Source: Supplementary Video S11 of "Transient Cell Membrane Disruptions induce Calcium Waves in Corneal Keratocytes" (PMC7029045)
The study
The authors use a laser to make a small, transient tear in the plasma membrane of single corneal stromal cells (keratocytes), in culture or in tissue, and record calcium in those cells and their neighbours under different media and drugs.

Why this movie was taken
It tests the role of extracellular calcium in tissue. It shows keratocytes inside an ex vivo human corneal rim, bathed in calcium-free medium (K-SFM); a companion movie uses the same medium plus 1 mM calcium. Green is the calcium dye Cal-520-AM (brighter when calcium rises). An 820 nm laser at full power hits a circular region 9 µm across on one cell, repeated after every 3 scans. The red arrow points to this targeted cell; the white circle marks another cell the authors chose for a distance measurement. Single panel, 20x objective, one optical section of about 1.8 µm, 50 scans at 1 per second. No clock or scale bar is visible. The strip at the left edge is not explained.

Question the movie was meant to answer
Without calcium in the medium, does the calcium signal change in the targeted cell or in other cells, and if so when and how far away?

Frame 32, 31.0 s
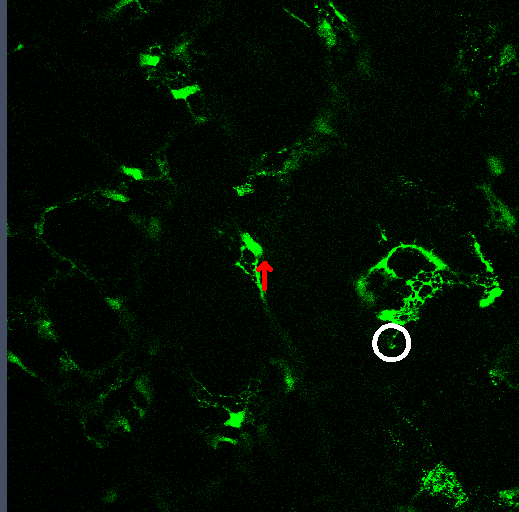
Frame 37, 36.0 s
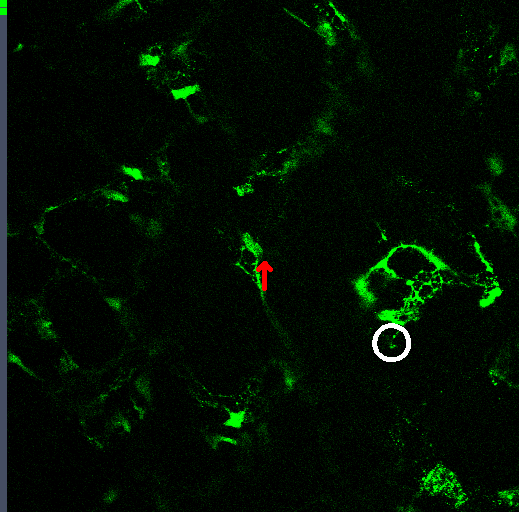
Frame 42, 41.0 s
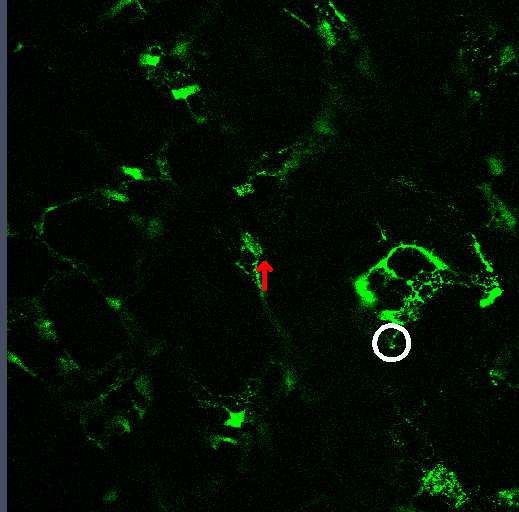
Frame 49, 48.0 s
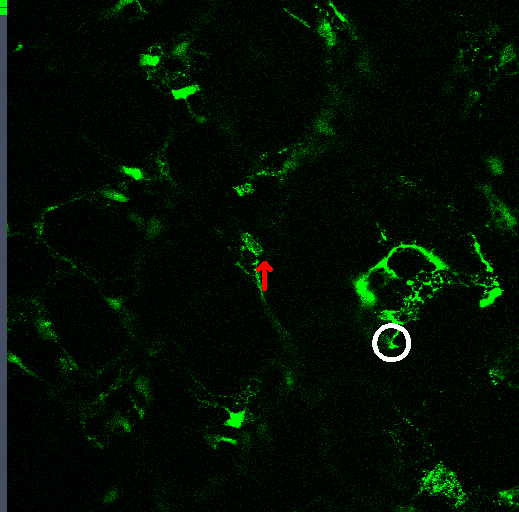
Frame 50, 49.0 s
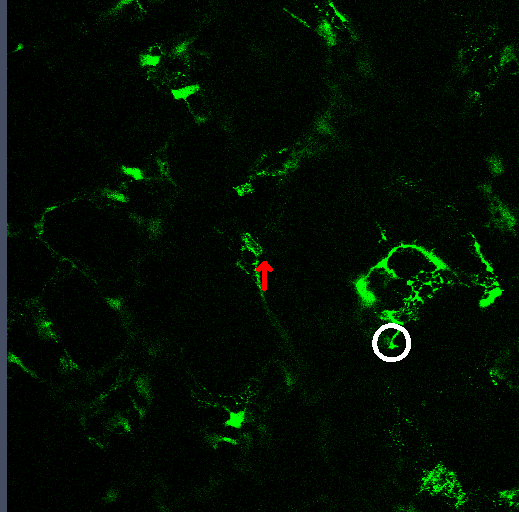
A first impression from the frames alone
The cell chosen for the distance measurement responds late and follows its neighbour, not the target. The circled thread and foot rise modestly at about 40 s, step up at 43 and 46 s and stay raised, more than 20 scans after the target's onset. They come last in the networked cell's sequence and the thread appears to touch that cell's lobe. The lobe has already fallen, so simple simultaneous calcium spill is unlikely. Inference: delayed IP3 passage, ATP released secondarily by the networked cell, or slow diffusion of ATP from the target. This matters because the target-to-circle distance may be a chain of relays that did not start at the target.

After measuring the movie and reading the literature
Circled "farthest" cell follows a neighbouring wave
In one movie of a human corneal rim, the distant cell used to measure how far a wound signal spread lit up last in a slow calcium wave through the neighbouring cell cluster, and that wave was visible about nine scans before the laser-targeted cell showed any calcium rise; whether the laser started the wave was not tested.

Three tests the strong claim needs cannot be run here: a no-laser recording of the same rim, a block of junctions or ATP, and a repeat in this cluster. What follows rests on one circled cell in one of six tissue movies.

The observation holds. The circled process is flat until about frame 41, rises at 42-44 and roughly doubles by 47, while the target rises at 17 and has faded by then. Tissue does not move and control regions stay flat.

It follows its cluster. Brightening begins in the network at frames 8-11, reaches the upper-left arm and lower lobe at 16-17 and the left lobe at 26, then a faint arc at 37, 41 and 42 and the circled foot at 44 (maps). This path comes nearer the target and then moves away, which direct spread from the target should not do. The regions were drawn after seeing the map.

The first reader missed that the network starts about nine scans before the target changes. The four largest early rises among 266 patches lie in it, and a cell to its right is already fading at the start. I put an origin independent of the laser at about even odds. Strip marks suggest pulses from frame 1, and the targets in S14 and S28 brighten by frames 11-14, so invisible early damage could have started the wave.

Two details need changing. The steps at frames 44 and 47 follow laser marks, and falling signals step there too, suggesting unrecorded time at each pause; for the circle alone this is not significant. And the left lobe, where the arc begins, was still near its peak, so spread within one cell, IP3 and ATP cannot be told apart.

Results against a wider claim: none of the five other tissue movies clearly repeats it. S13, S14 and S28 look like ordinary outward responses, S27 drifts, and in S12 the circled spot rises after the target, although one more distant cell brightens early. In S11 itself a small unconnected patch also rises at frame 44.

The paper plots only distance and shows this cell before and after. It suggests neighbour-to-neighbour signalling but gives no timing. The same group later described oscillating cells in corneal epithelium. What remains new is this one stromal case, and a doubt about one illustrated distance, not about the group result.

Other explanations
1) Early sub-visible laser damage releases a messenger that starts the network at frame 8, which then relays to the circle. For: pulses appear to run from frame 1, and 2 of 6 targets (S14, S28) rise clearly before frame 17. Against: this target is flat to frame 16, the response starts 164-172 px away rather than on the near side (119 px), and the right-hand cell was already changing. About 35%; not excluded.

2) Direct slow diffusion (e.g. ATP) from the target. For: late response at about 125-135 µm; a separate distant patch rises at frame 44. Against: onset order does not follow distance, and the network precedes the target. About 10%.

3) Secondary ATP release or delayed IP3 passage to a separate circled cell. This concerns only the last step and is compatible with the best explanation. It cannot be separated from spread within one cell, because the faint arc rises progressively (37, 41, 42, 44). Untested.

4) Glare from the bright lobe. It may add haze, but the sharp thread and foot brighten themselves. Below 5%.

5) Movement or focus. Drift ≤0.1 px, control regions flat; an axial shift cannot be fully excluded in one section. Below 5%.

6) Each pulse triggering a step at the circle. Unlikely, because decays step too, but the circle alone is not significant (p=0.095).

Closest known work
NEAREST OPENED: PMC11023258 (same group, 2024): in corneal EPITHELIUM some cells oscillate at about 0.03-0.05 Hz alongside wound waves. Same: calcium activity besides the wound wave. What is left as new: one cluster in intact human corneal STROMA, brightening before the target, and ending at the cell chosen for the distance measure.

PMC7029045 (source, opened): same cell and movie; distance only, no timing.

PMC5640625 (astrocytes, opened): fast proximal junction wave and slow distal ATP wave. Same: delayed distal responders. Differs: centred on the stimulated cell.

PMC9117764 (corneal epithelium after injury; opened at selected passages): wound signalling; the passages seen do not report this.

Abstract only: PMC6312409 (spontaneous periodic waves in adult cochlea) and PMC9364045 (astrocytes, separating spontaneous activity from the response to laser lysis).

Searches in checks found no report of spontaneous keratocyte waves in intact stroma; they cover only openly licensed titles and abstracts.

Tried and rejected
Laser-triggered bursts at the circle: disfavoured, because decaying signals step at the same pauses. Drift: none. Global brightness change: control regions flat. General repeat: rejected. S14 (circle onset 34, target 11) and S28 (41, 14) fit an outward response; S13 is nearly simultaneous (17, 17); S27's circle climbs slowly from the first frames, 141 to 197. S12: circle mask and target both cross threshold at frame 16, but the circled spot itself rises only from about frame 30, after the target; that target is already up 15% before 17, and a neighbour above the circle climbs earlier. A cell at (480,70) in S12 gains 162% before frame 17, is farther from the target than the circle and was not circled. In a check, S12's circle and S13's circle crossed threshold at frames 14 and 16, just before their targets at 17; the a check masks removed that lead, so I do not use it. The sham test in a check failed through an indexing error and was rerun in a check.

